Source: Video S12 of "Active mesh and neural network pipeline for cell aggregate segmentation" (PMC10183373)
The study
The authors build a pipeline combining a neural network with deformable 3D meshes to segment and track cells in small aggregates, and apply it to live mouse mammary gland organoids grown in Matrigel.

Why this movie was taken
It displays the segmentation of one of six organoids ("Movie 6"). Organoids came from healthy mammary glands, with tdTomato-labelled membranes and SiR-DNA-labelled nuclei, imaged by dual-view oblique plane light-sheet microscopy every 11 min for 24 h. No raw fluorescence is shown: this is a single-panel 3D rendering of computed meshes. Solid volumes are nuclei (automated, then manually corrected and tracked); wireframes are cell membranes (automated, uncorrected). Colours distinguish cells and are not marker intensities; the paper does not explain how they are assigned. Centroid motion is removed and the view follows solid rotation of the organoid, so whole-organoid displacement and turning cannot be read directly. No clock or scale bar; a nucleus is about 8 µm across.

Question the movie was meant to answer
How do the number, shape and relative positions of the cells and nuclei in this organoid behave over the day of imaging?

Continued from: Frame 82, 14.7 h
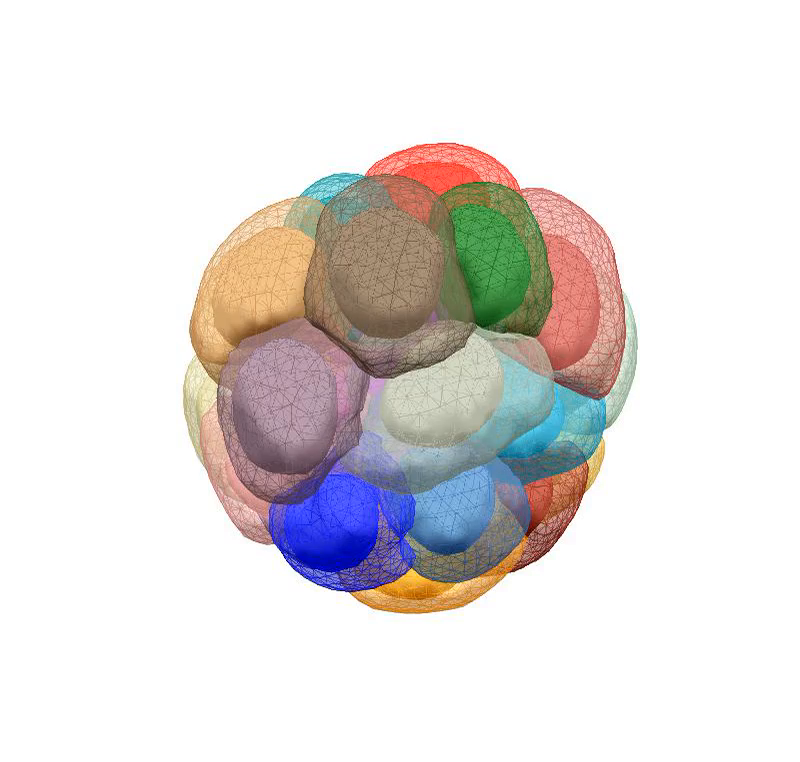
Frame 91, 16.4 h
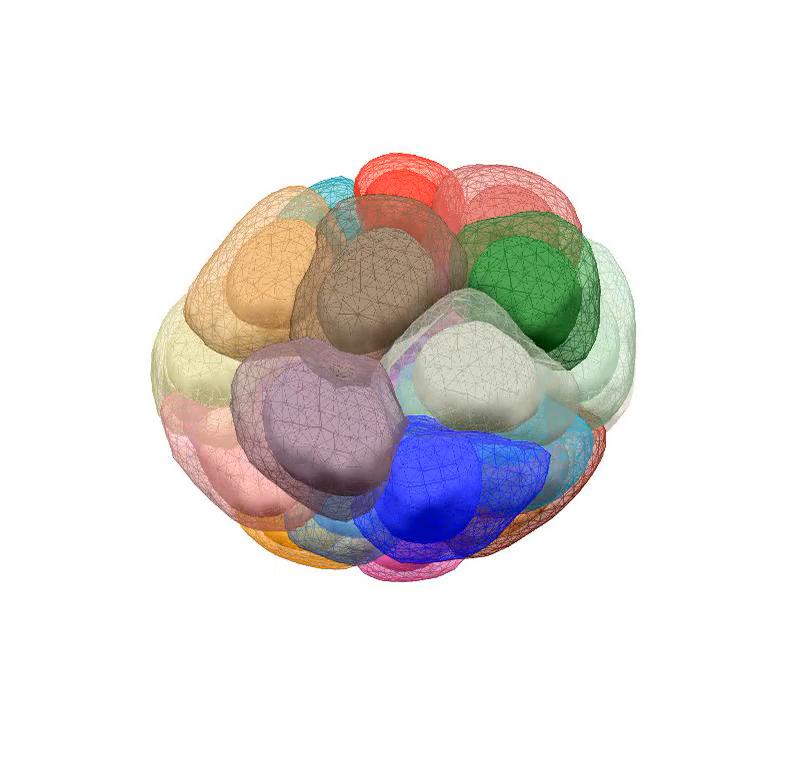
The organoid exchanges neighbours at its lower side, where the lower-left cell slides beneath the pale cell and over the cell to its right. By 15.3 h it largely covers that neighbour, which reappears on its other side from about 15.8 h. The two move oppositely, so rigid turning alone cannot explain the swap; crawling and junction remodelling remain plausible. The advancing cell's nucleus lengthens crosswise at 15.3 to 15.8 h, then becomes compact and more upright by 16.4 h, consistent with reversible squeezing during passage.

Above, the replacement cell reaches the pale cell by 15.3 h, closing the cleft over the deeper cell, while the follower narrows between its neighbours and later broadens. Between 16.0 and 16.4 h the follower retreats once more and the pale cell pushes a pointed lobe between it and the displaced cell, with cells beneath visible through its mesh. This fits alternating pushing or renewed protrusion. The swirl along the rim continues. Overlapping outlines complicate the upper-left cell, but no division is established.

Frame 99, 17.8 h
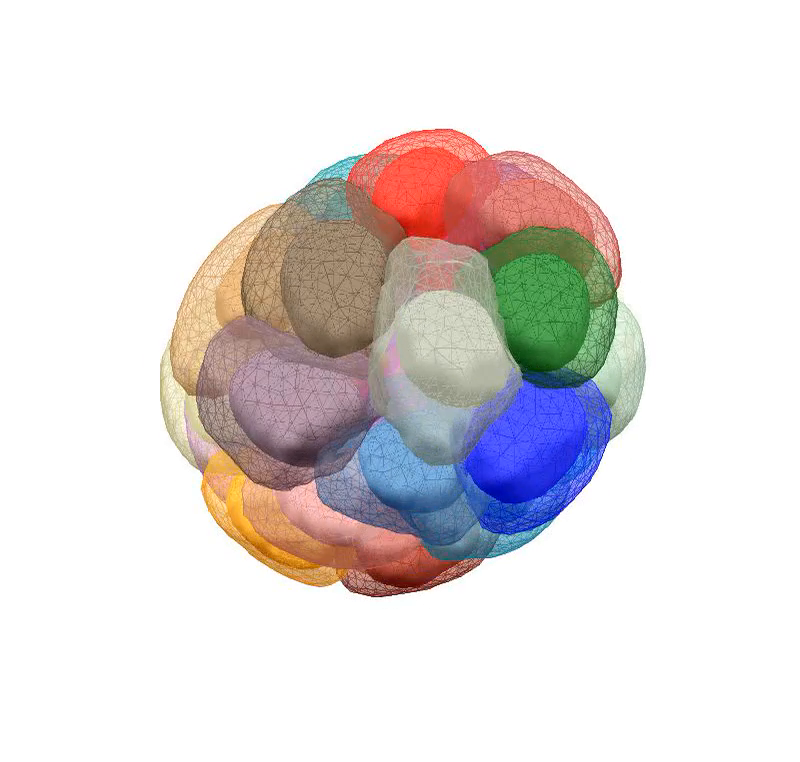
The organoid rearranges again around the pale cell. The former lower-left cell, which had just slid beneath the pale cell, continues about one nuclear diameter around its lower right side and meets the displaced cell by 17.6 h. The neighbour it had covered rises into the vacated place and borders the pale cell. The displaced cell barely moves, so rigid turning cannot explain this; crawling and junction remodelling remain plausible.

The follower drives a tapered end down between the replacement and pale cells at 17.1 to 17.3 h, its nucleus lengthening behind it, then withdraws by 17.6 h. Because the nucleus moves too, this is probably real rather than a mesh error, and fits the earlier back-and-forth pushing or polarity switching.

As the follower leaves, the pale cell stretches lengthwise. Its lobe reaches the top cell by 17.8 h, while its nucleus stays roundish, so protrusion need not deform it. A deeper cell shows in the cleft beside it, so no lumen opens there. No division is visible.

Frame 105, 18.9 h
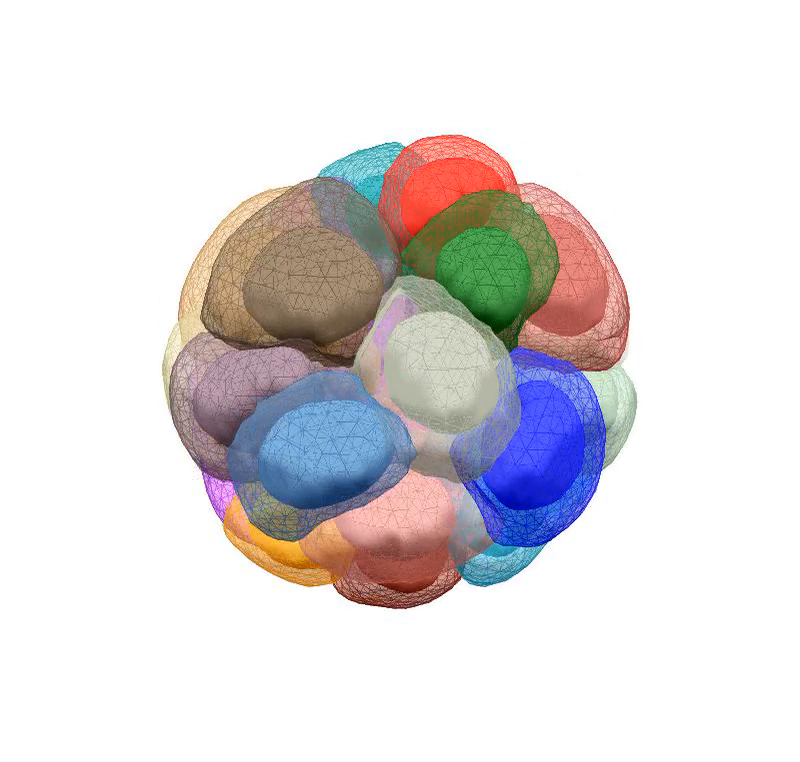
The organoid makes two neighbour exchanges around the pale cell, whose contact with the top cell proves brief. The displaced cell moves up and inward, pressing along the lobe's flank by 18.2 h. The lobe narrows and shortens, and by about 18.5 h the displaced cell and follower close in above it, cutting off the top cell. The displaced cell's nucleus lengthens obliquely at 18.2 to 18.4 h, then rounds, consistent with transient squeezing; the lobe may have been pushed back or retracted.

Below, the light neighbour under the pale cell travels about one nuclear diameter leftward over the replacement cell, drawing in its rear from beside the former lower-left cell by 18.5 h. A lower-rim cell fills the gap and reaches the pale cell by 18.7 h. The former lower-left cell barely moves, so rigid turning cannot explain this swap; crawling with junction remodelling can.

The follower's nucleus turns from upright to crosswise as its cell broadens. No division is visible.

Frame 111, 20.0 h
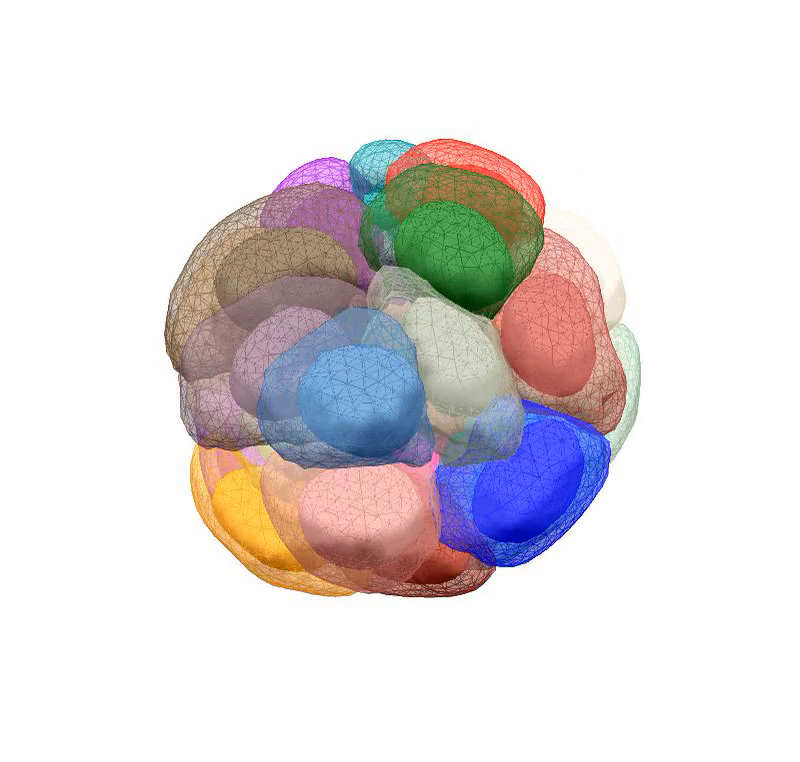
The organoid reseals around the pale cell at two sites. The replacement cell spreads up over the follower's lower edge and meets the pale cell's upper flank by about 19.5 h, cutting the follower off on the visible surface. The follower withdraws and its nucleus flattens crosswise, consistent with squeezing, though covering and tilt contribute.

On the opposite side, the upper-right rim cell descends while the displaced cell's lower tip pulls up. By 19.6 h it borders the pale cell and separates the displaced cell from the former lower-left cell in another likely T1 exchange. These opposing movements argue against rigid turning alone.

The light neighbour returns toward the pale cell, clearly overlapping it by 20.0 h, so its leftward passage was not a persistent migration; neighbours may push it, or its polarity may switch. Between these advancing cells the pale cell narrows, and its once-rounded nucleus stretches obliquely, supporting reversible compression. The lower-rim cell and former lower-left cell also close together below. No division is visible.

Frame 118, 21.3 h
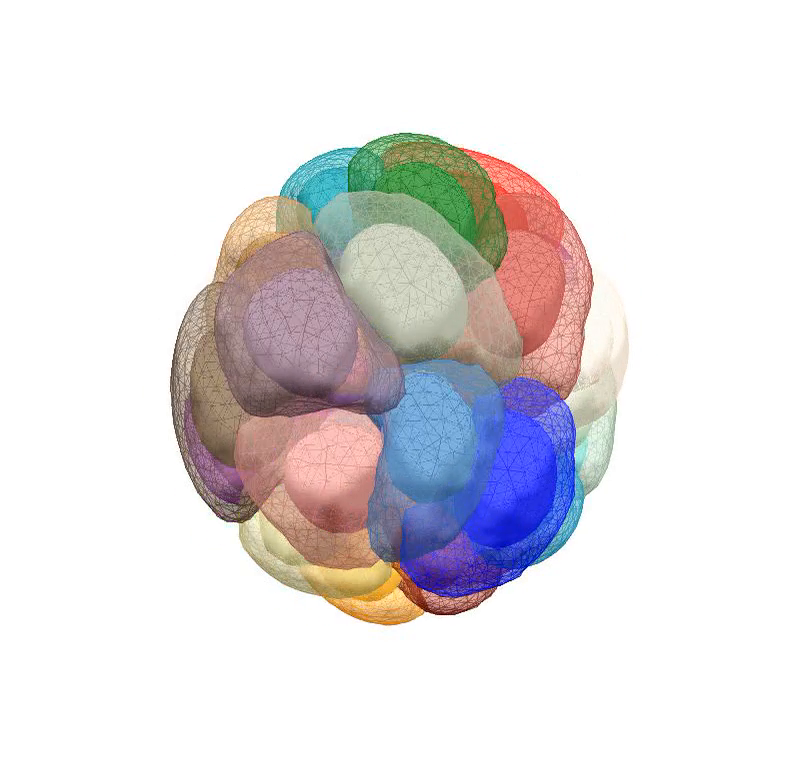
The organoid exchanges neighbours as the light neighbour drives obliquely between the pale and lower-rim cells. Its front moves toward the lower rim by 20.4 h, meets the former lower-left cell by 20.7 h and then wedges between that cell and the lower-rim cell. The former lower-left cell barely moves, so rigid turning alone cannot explain this. The light neighbour's rear tapers, then shortens by 21.3 h, consistent with crawling and late release of adhesions. Its nucleus stretches along its path at 20.4 to 20.9 h, then partly rounds, again suggesting reversible squeezing.

As it leaves, the pale cell draws its lower lobe off the former lower-left cell, broadens upward and reaches a top cell. Its nucleus becomes wider, supporting relief of compression, though less covering contributes. The replacement cell spreads over the follower and extends a blunt point into the vacated space by 21.3 h. The follower descends along the left flank in the continuing rim swirl, possibly residual rotation. No division is visible.

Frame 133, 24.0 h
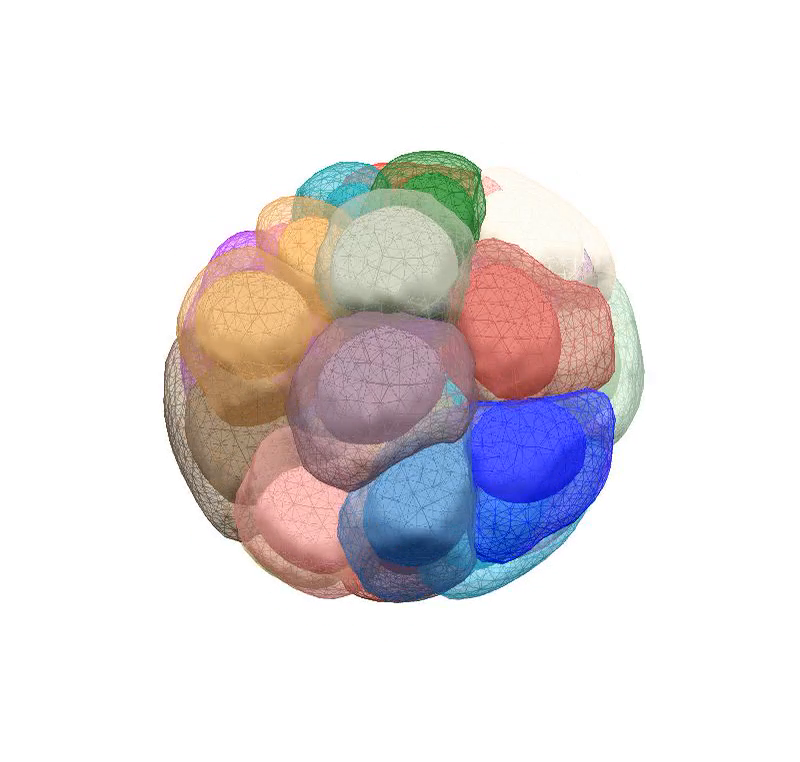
The organoid ends the day still exchanging neighbours. The replacement cell follows its blunt point into the middle of the near face by 21.8 h, partly covering the light neighbour, then drives down between it and the lower-rim cell by 23.1 h. The light neighbour, pushed aside, next slides back down, meeting the lower-rim cell by 24.0 h as the replacement cell retracts. Behind it, the upper-right rim cell descends and the former lower-left cell rises until they meet by 23.6 h. Their opposing movements exclude rigid turning alone and fit alternating pushing or polarity switching.

The replacement cell's nucleus turns crosswise, upright, then crosswise again with its cell, consistent with reversible deformation and reorientation.

On the upper-left flank, the former top cell, which had slid over the original upper-left cell by 7.5 h, spreads over the follower. The second nucleus beside it from about 23.1 h carries the identity of that original upper-left cell. Both were already separate cells at 0.0 h, so these are old neighbours side by side again, not new daughters. The ball remains compact, its outline only about 4% larger than at the start, with roughly as many visible cells, so rearrangement outweighs visible growth; the interior remains hidden.

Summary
The organoid behaves as a cohesive but fluid epithelial ball: its cells keep trading neighbours while the cluster stays compact. Likely T1 exchanges occur at 0.2 to 0.5 h and 2.4 to 3.3 h. Whole cells then push through the outer layer from 5.5 to 7.5 h and 7.5 to 9.8 h, and their neighbours reseal behind them. From about 11.6 h many moves reverse: the follower repeatedly advances and withdraws, and the cell that inserted at 5.5 h becomes a hub whose neighbours circulate around it. Exchange continues to 24.0 h. Nuclei lengthen as their cells squeeze past neighbours and usually round again within an hour or so.

Cells moving past each other in opposite directions exclude rigid turning as the only cause. In other epithelia, actomyosin shortens junctions, or junction lengths fluctuate at random until some neighbours swap (PMC5703647). Either may act here, with cadherin remodelling and integrin grip on matrix, but the movie labels none of them. The organoid also turns as a whole: in a companion rendering with only centroid motion removed, nuclei stream across the face together, at very roughly 15 to 55° per hour, or about two turns in the day. Here that turning is largely subtracted. The remaining rim swirl could be cells turning at different rates or imperfect subtraction.

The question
The movie answers partly. Relative position is clearest: the cells keep changing neighbours, as shown at 0.2 to 0.5, 5.5 to 7.5, 10.0 to 10.7, 17.8 to 18.9 and 21.8 to 24.0 h. Shape is fairly clear: nuclei deform reversibly, for example at 8.4 to 8.7 and 20.0 to 21.3 h, although view angle and covering contribute, and thin cell processes may be errors in the uncorrected membrane meshes. Number is poorly answered: about eighteen cells show at both 0.0 and 24.0 h, within an outline only about 4% larger at the end, and no division is established. The second nucleus at 23.1 h belongs to a cell already present at 0.0 h. With the companion view at least twenty-five distinct nuclei can be told apart at the end, but the two views do not cover the whole surface at the start, so the total cannot be compared. The interior cannot be assessed for a lumen.

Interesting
Some cells stay near each other despite the exchanges. The follower and replacement cells lie side by side at 0.0, 6.4, 11.6 and 17.8 h, with nuclear centres within about 1.3 nuclear diameters in four fifths of the frames where both are seen. The former top cell and original upper-left cell, which slid over each other by 7.5 h, are neighbours again at 24.0 h. They could be sisters, adhere preferentially, or simply be confined by crowding. I am moderately sure of the proximity and unsure of the cause. Three-dimensional neighbour retention could be compared with simulated shuffling, and lineage and cadherin levels measured.

Cells often reverse, as the follower does at 11.6 to 13.1 and 16.4 to 17.8 h. In human mammary organoids in collagen, groups of cells in branches reverse about every 108 min and alveoli rotate persistently (PMC10903482); here single cells reverse on top of the rotation. This suggests switching polarity or passive pushing. I am confident of the reversals, not the mechanism. Rac and myosin reporters, or optogenetic Rac inhibition in one cell, could separate these.

Nuclei usually stretch during passage, yet the replacement cell's nucleus stays nearly round at 10.0 to 10.7 h. Available space or nuclear stiffness may differ. I am only moderately sure, because of viewing angle. Three-dimensional nuclear aspect ratio could be compared with local crowding, then with lamin A/C depleted.

